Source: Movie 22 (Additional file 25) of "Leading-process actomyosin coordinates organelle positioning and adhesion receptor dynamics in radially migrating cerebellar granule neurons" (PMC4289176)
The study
The authors film granule neurons from postnatal day 7 mouse cerebellum migrating along glial fibres in culture, and test what actin and myosin II do in positioning organelles and in adhesion.

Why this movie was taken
It is a computed plot of a spinning-disk confocal z-stack sequence of one untreated neuron expressing RFP-UTRCH (utrophin actin-binding domain, stable F-actin) and JAM-C-pHluorin (adhesion receptor; pHluorin fluoresces only at neutral pH, so it reports surface receptor). The cell was segmented in 3D and is drawn in a tilted box. The grey line approximates the migration vector, set from the soma to the leading-process tip in the first frame. Black bars are selected planes perpendicular to it. The curves above the line give fluorescence along the cell: red, RFP-UTRCH; green, JAM-C-pHluorin. The small outlines on the bars are not explained in the caption. No clock or scale bar. The original sequence was taken every 5 min for 65 min; this file has only 6 frames, so its frame interval is unsure.

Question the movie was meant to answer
How are surface JAM-C and F-actin each distributed along the neuron over time, and how do the two distributions compare?

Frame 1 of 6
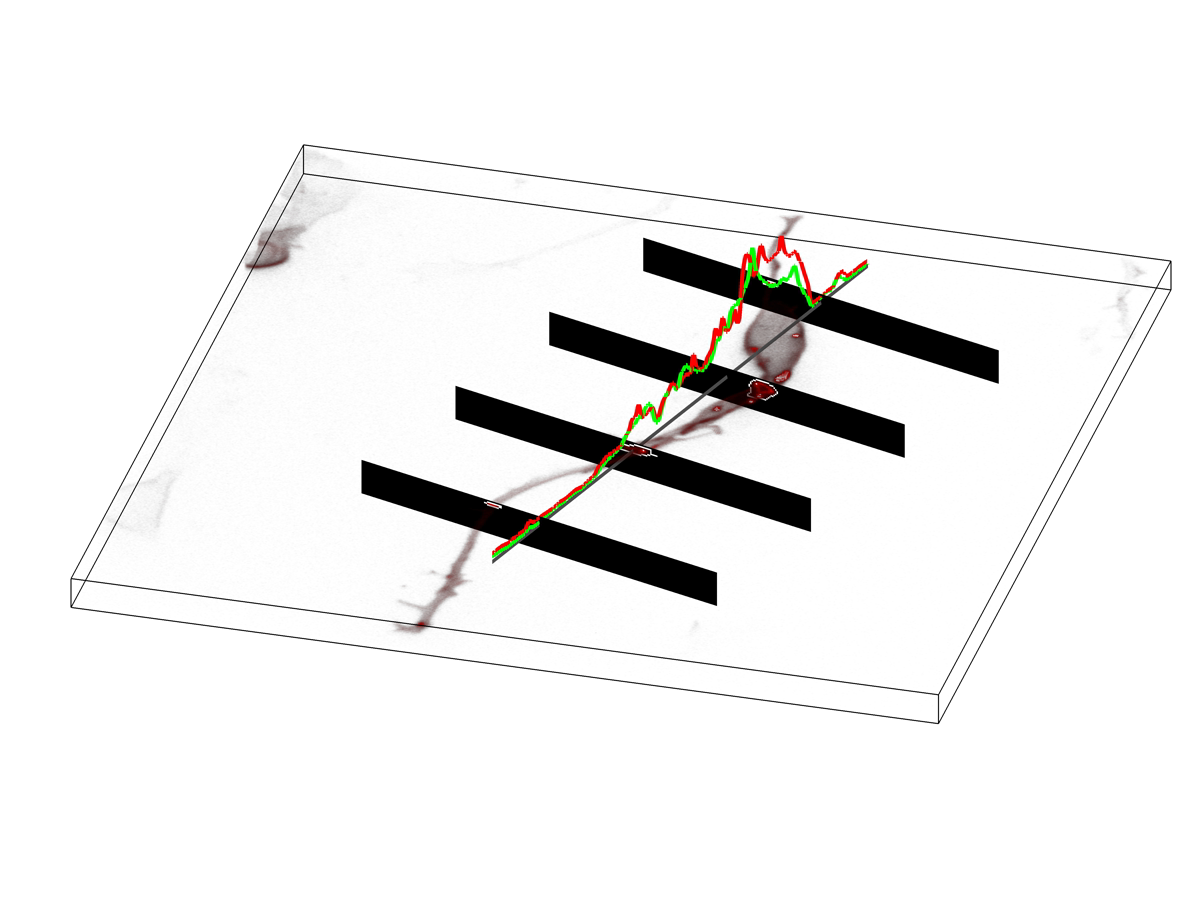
This cerebellar granule neuron is a bipolar migrating cell, with a long leading process ahead of its soma and a thinner process behind. In earlier work, such neurons advance in a two-stroke cycle: the centrosome and other organelles move into a dilated proximal leading process, then the nucleus and soma follow, with F-actin flowing forward through the dilation (PMC5331215). Pulling the soma needs adhesion to act against. JAM-C is one candidate, so the experiment asks whether surface JAM-C sits where stable F-actin, reported by RFP-UTRCH, accumulates.

The two profiles appear to be labelled the wrong way round. In the two-channel recording of this same cell, the spikier profile assigned to F-actin follows JAM-C clusters, and the smoother one follows UTRCH. I read them exchanged throughout.

The neuron is fully polarized, with a rounded soma, a thick proximal leading process with a short side branch, and a slender distal process with filopodia-like projections that runs out of the field. The intense patches just ahead of the soma and along the proximal process are surface JAM-C clusters, several of them also F-actin-rich.

Both profiles are low distally and climb toward the soma. F-actin then peaks at the soma's front, where a dense actin spot lacks a receptor cluster, and falls across the cell body. JAM-C stays high across the soma, where a large membrane area may contribute if signal is summed. One frame cannot show movement.

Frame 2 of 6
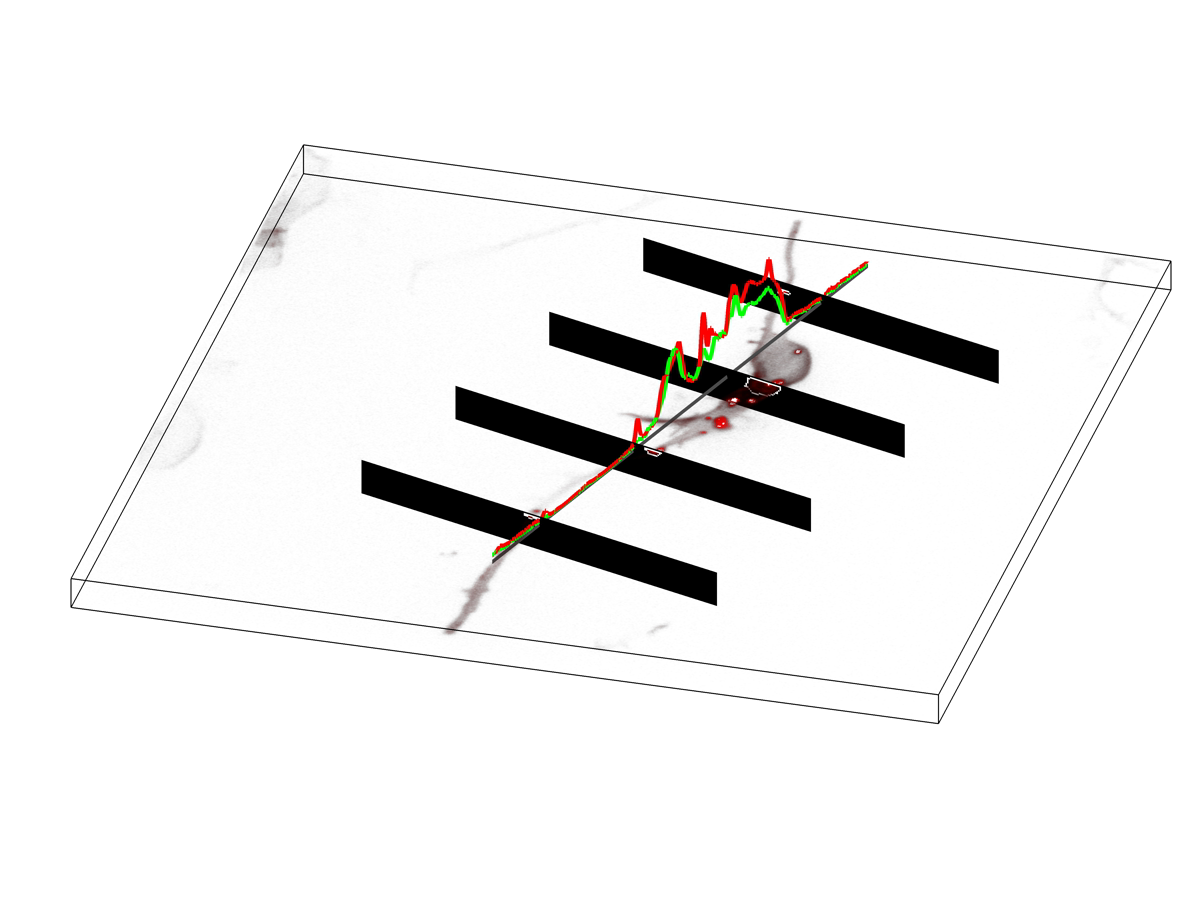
The neuron has begun a forward step, about 15 min after the first frame: the soma's rear edge moves about 5 µm toward the leading process while its front barely moves, so the cell body looks shorter and rounder. The proximal process has broadened into a wedge, consistent with the dilation that precedes nuclear advance, and an F-actin-rich fan of spikes spreads from its side, where a short branch stood before. The distal process has straightened and lost most of its fine projections, perhaps because tension is rising.

F-actin and surface JAM-C now share a sharp new peak in this dilation, where a JAM-C patch lies at the base of the actin fan. Because the process is much smaller than the soma, bulk alone is unlikely to explain it; the receptor probably concentrates there with actin. The overlap is partial. Nearer the soma, a second JAM-C spike has only a weak F-actin shoulder, while the dense actin spot at the soma's front still lacks a receptor cluster. JAM-C exceeds F-actin across the soma. Local assembly, transport or delivery to the surface could each produce this redistribution.

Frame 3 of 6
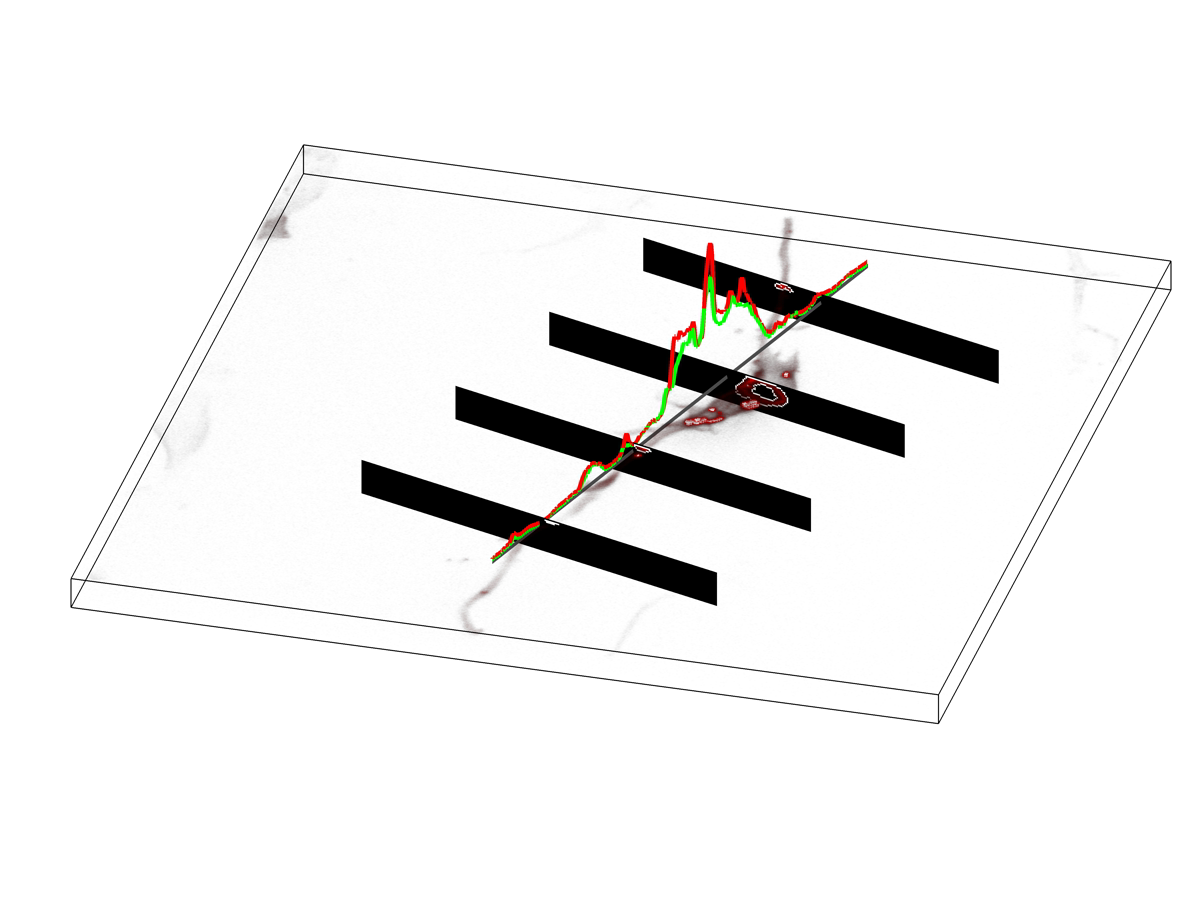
The soma has now moved forward into the proximal dilation, its rear by about 5 µm in 10 min. Its rear has become angular and narrowed, with short spikes probably left by retraction, and a JAM-C spot near its rear has advanced with it. The second plane now cuts a ring of signal around a dim core, probably surface membrane around the nucleus-filled interior.

Surface JAM-C is now highest at the soma's front, where the process joins it. This patch lies where the earlier JAM-C spike was and has grown, and F-actin now peaks sharply there too. The arriving soma would raise the signal broadly; the narrow peak suggests local enrichment of both. Farther forward, the shared patch has stretched into a streak without moving much, and JAM-C there begins slightly ahead of F-actin. Near-stationary receptor clusters met by an advancing soma would fit adhesions that actomyosin pulls against, but force is not measured here. The dense, JAM-C-poor actin spot has also barely moved, so the soma is sliding past it.

The distal process is thinner and bent, so the tension I suggested earlier may have eased. A mid-process swelling carries a small peak of both markers.

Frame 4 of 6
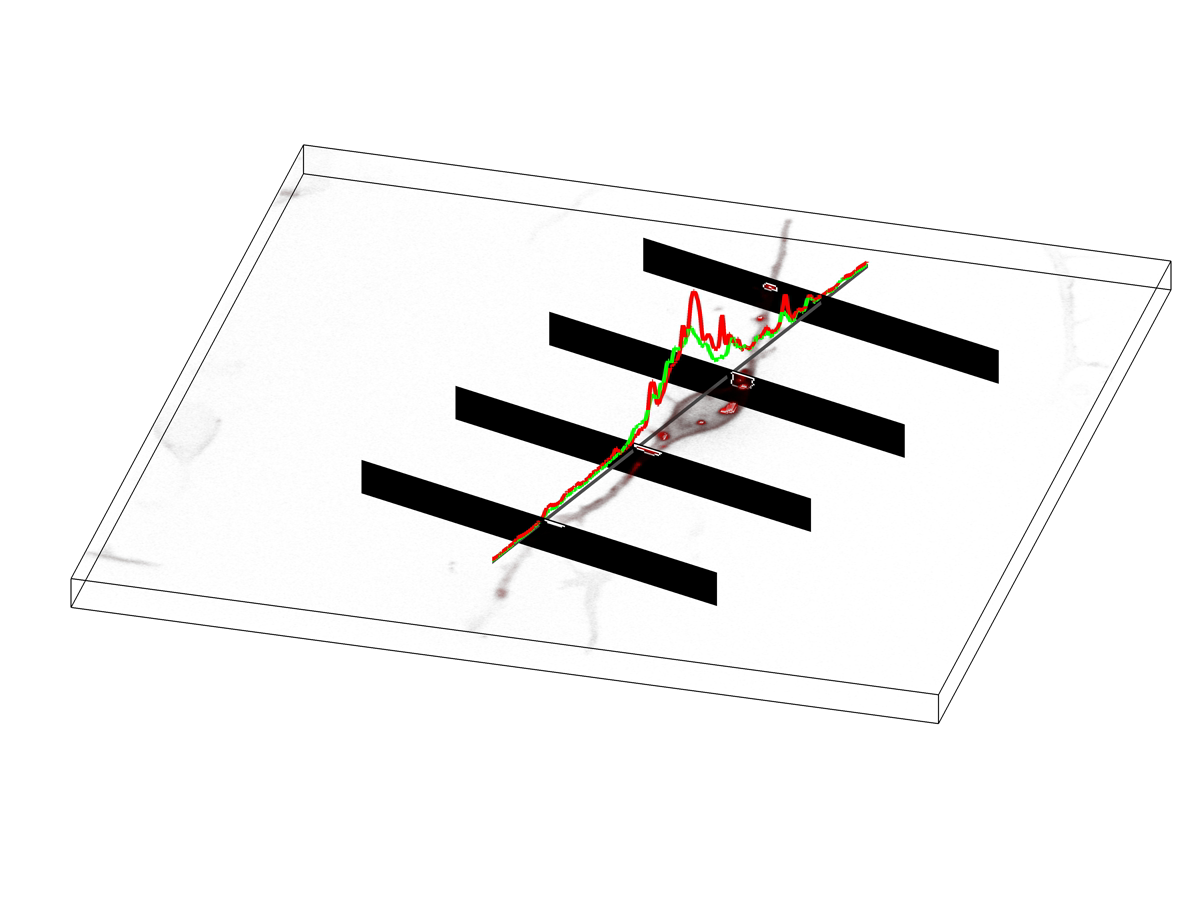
The neuron has completed a large soma advance, about 8 µm in 15 min at its rear: the cell body now fills what was the proximal dilation, and its angular, spiky rear has drawn into a tapering neck that continues as the trailing process. Contraction behind the nucleus, pulling from ahead, or both could produce this.

The tallest JAM-C peak has shifted forward only about 3 µm, so it now marks a cluster at the soma's rear flank. This is probably last frame's front cluster overtaken by the cell body, as a substrate-held adhesion would be. F-actin forms only a broad hump there, without the earlier sharp peak, so local actin enrichment may have weakened while the surface receptor stayed clustered. JAM-C spikes in the neck and trailing process have weak or modest F-actin counterparts.

The JAM-C-poor actin spot has also stayed nearly in place and now lies in the neck behind the soma, so the cell body has passed it. At the new soma front, a smaller JAM-C cluster has a weaker F-actin shoulder, while just ahead F-actin exceeds JAM-C along a dense actin bundle in the process base. The distal process is slender; its mid-process swelling has gone, and a compact swelling now lies farther out.

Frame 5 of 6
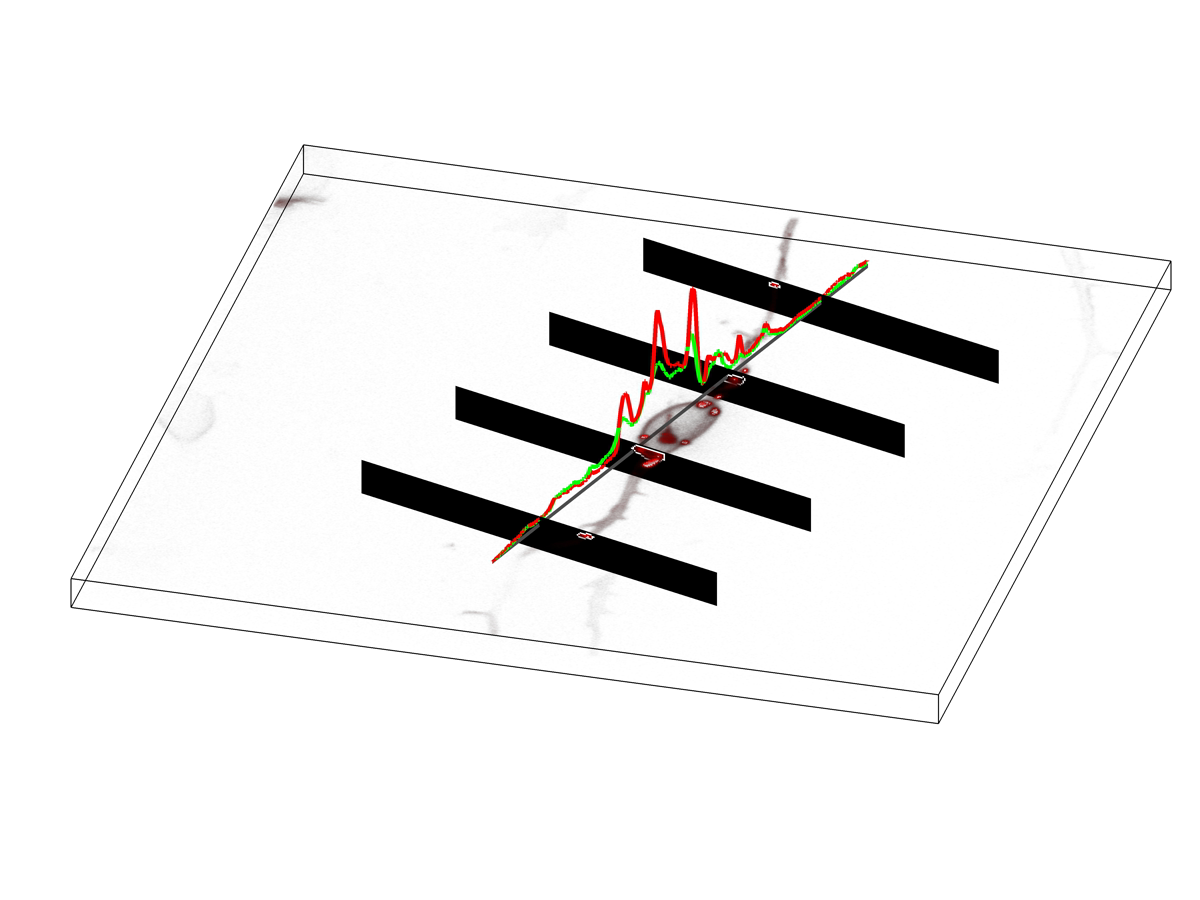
The neuron is finishing its advance, about 5 µm at its rear in 15 min, and preparing a new base ahead of the soma that is rich in both F-actin and JAM-C. The soma is now a compact ellipse, its tapering rear drawn in, with surface membrane outlining a dim interior, probably the nucleus. The proximal leading process has thickened and sprouted short spikes, perhaps as dilation begins again. The distal process persists only as a faint thread without its swelling, so it may have thinned or lost surface receptor.

The tallest pair of JAM-C peaks includes the rear one, which has barely moved and now marks spots at the soma's extreme rear, strengthening the idea of a held adhesion that the cell body passes. F-actin peaks sharply there again, so this cluster can regain actin. The second tall JAM-C peak is a new patch over the middle of the soma, with only a small F-actin hump; it could lie on the upper or lower surface. The former front cluster is probably the small spot now on the soma's flank. At the process base, a new JAM-C cluster has a lower F-actin partner; just ahead, F-actin exceeds JAM-C along the proximal process. The JAM-C-poor actin spot remains behind the soma and has begun to move forward.

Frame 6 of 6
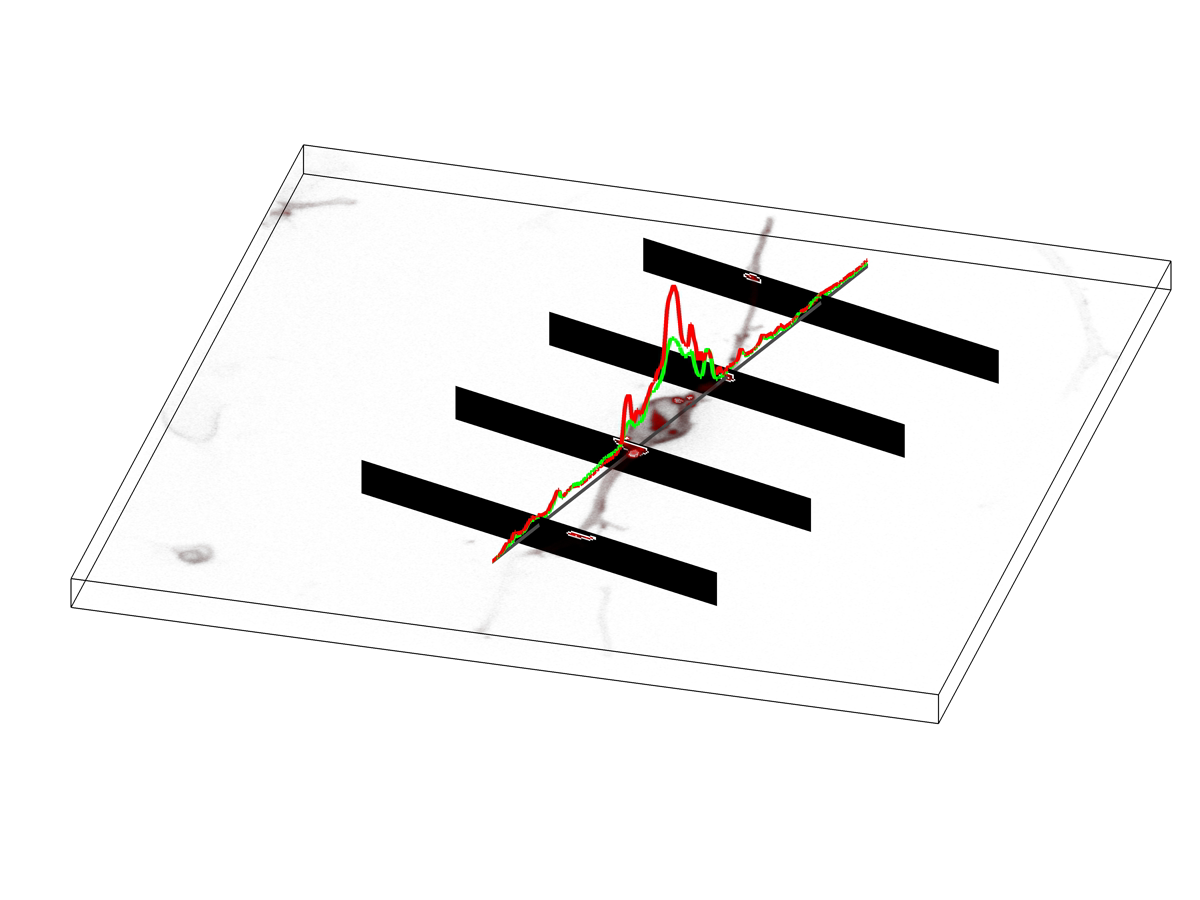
The soma has paused: over about 10 min its front and rear hardly shift along the migration axis, after advancing in every earlier interval. It instead swings about 2 µm sideways with the trailing process and keeps nearly the same length, with a more angular outline. The JAM-C cluster at the process base also stays in place with a lower F-actin partner, and the proximal process ahead remains richer in F-actin than in JAM-C. A short side branch has extended from it farther ahead. The cell may be between steps, with its actin-rich front already built.

The spots at the soma's rear keep their position along the axis, but their JAM-C and F-actin peaks are lower, perhaps as this site disassembles. The tallest JAM-C peak is the patch within the soma outline, which has moved about 3 µm rearward although the soma did not, so this one is not held in place; rearward surface flow or regrouping of receptor could contribute. F-actin rises there as a broader, lower hump. The JAM-C-poor actin spot has moved forward about 2 µm and now sits just behind the soma, so it may be dragged along once passed.

Across the movie, F-actin often peaks with surface JAM-C but in varying proportion: partial co-enrichment, not proof of adhesive force.

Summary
Migrating granule neurons are thought to advance when actomyosin in the leading process pulls the soma against adhesions. The two profiles here appear to be labelled the wrong way round: against the two-channel recording of the same cell, the spikier one follows surface JAM-C and the smoother one F-actin, and they are read that way. That recording also gives times: the six frames fall at about 2, 17, 27, 42, 57 and 67 min. This neuron starts polarized, with F-actin peaking at the soma's front and JAM-C high across the soma (frame 1). Its proximal process then dilates and a shared peak appears there (frame 2). The soma moves into the dilation (frame 3), fills it while the rear tapers (frame 4), then compacts as a new base rich in both markers forms ahead (frame 5). It then pauses along the axis (frame 6). The soma's rear advances about 23 µm in all, while one JAM-C cluster moves only about 3 µm and passes from the soma's front to its rear (frames 3 to 6). This fits a substrate-held adhesion, but exchange of receptor at a fixed site is possible.

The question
Largely answered for this cell. Both markers are low in the distal process and concentrate in the soma and proximal leading process, and the zone of enrichment moves forward with the cell. JAM-C adds discrete clusters to a diffuse surface signal; F-actin is smoother and favours the soma's front and the process base. Their peaks often coincide: in the dilation (frame 2), at the soma front (frame 3), and at the soma rear (frame 5). In the two-channel recording, F-actin inside JAM-C clusters is about 1.5 to 2.4 times that around them. The match is incomplete: only about 17 to 59% of the strongest F-actin area lies in clusters, a dense actin spot lacks them, and the mid-soma JAM-C patch has little F-actin (frames 5 and 6). F-actin exceeds JAM-C just ahead of the soma or in the proximal process (frames 4 to 6). Projected images, unknown scaling and one cell cannot establish molecular colocalization or adhesive force.

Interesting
1. The soma passes two near-stationary structures: a JAM-C cluster (frames 3 to 6) and a dense, JAM-C-poor F-actin spot (frames 1 to 4), which moves forward again only once behind the soma (frames 5 and 6). The first may be an anchorage and the second an organelle-associated or contractile site. High confidence in the positions, low in function. Traction imaging with labelled glia and a centrosome marker, with and without blebbistatin, would separate these.

2. At the passed JAM-C cluster, F-actin goes from a sharp peak to a broad hump and back to a sharp peak (frames 3 to 5), then both markers fall (frame 6). Actin coupling may fluctuate while the receptor stays clustered, before release or internalization. Low to moderate confidence. A pH-insensitive tag, brief acid quenching and photobleaching of each marker would test it.

3. The leading process loses fine projections (frame 2), its distal part fades to a thread (frame 5), and spikes or side branches form nearer the soma. The neuron may trade distal exploration for proximal traction. Low confidence, since the tip lies outside the field and dim parts may be missed. A membrane marker, a larger field and local actin disruption at the tip would test whether soma advance depends on it.

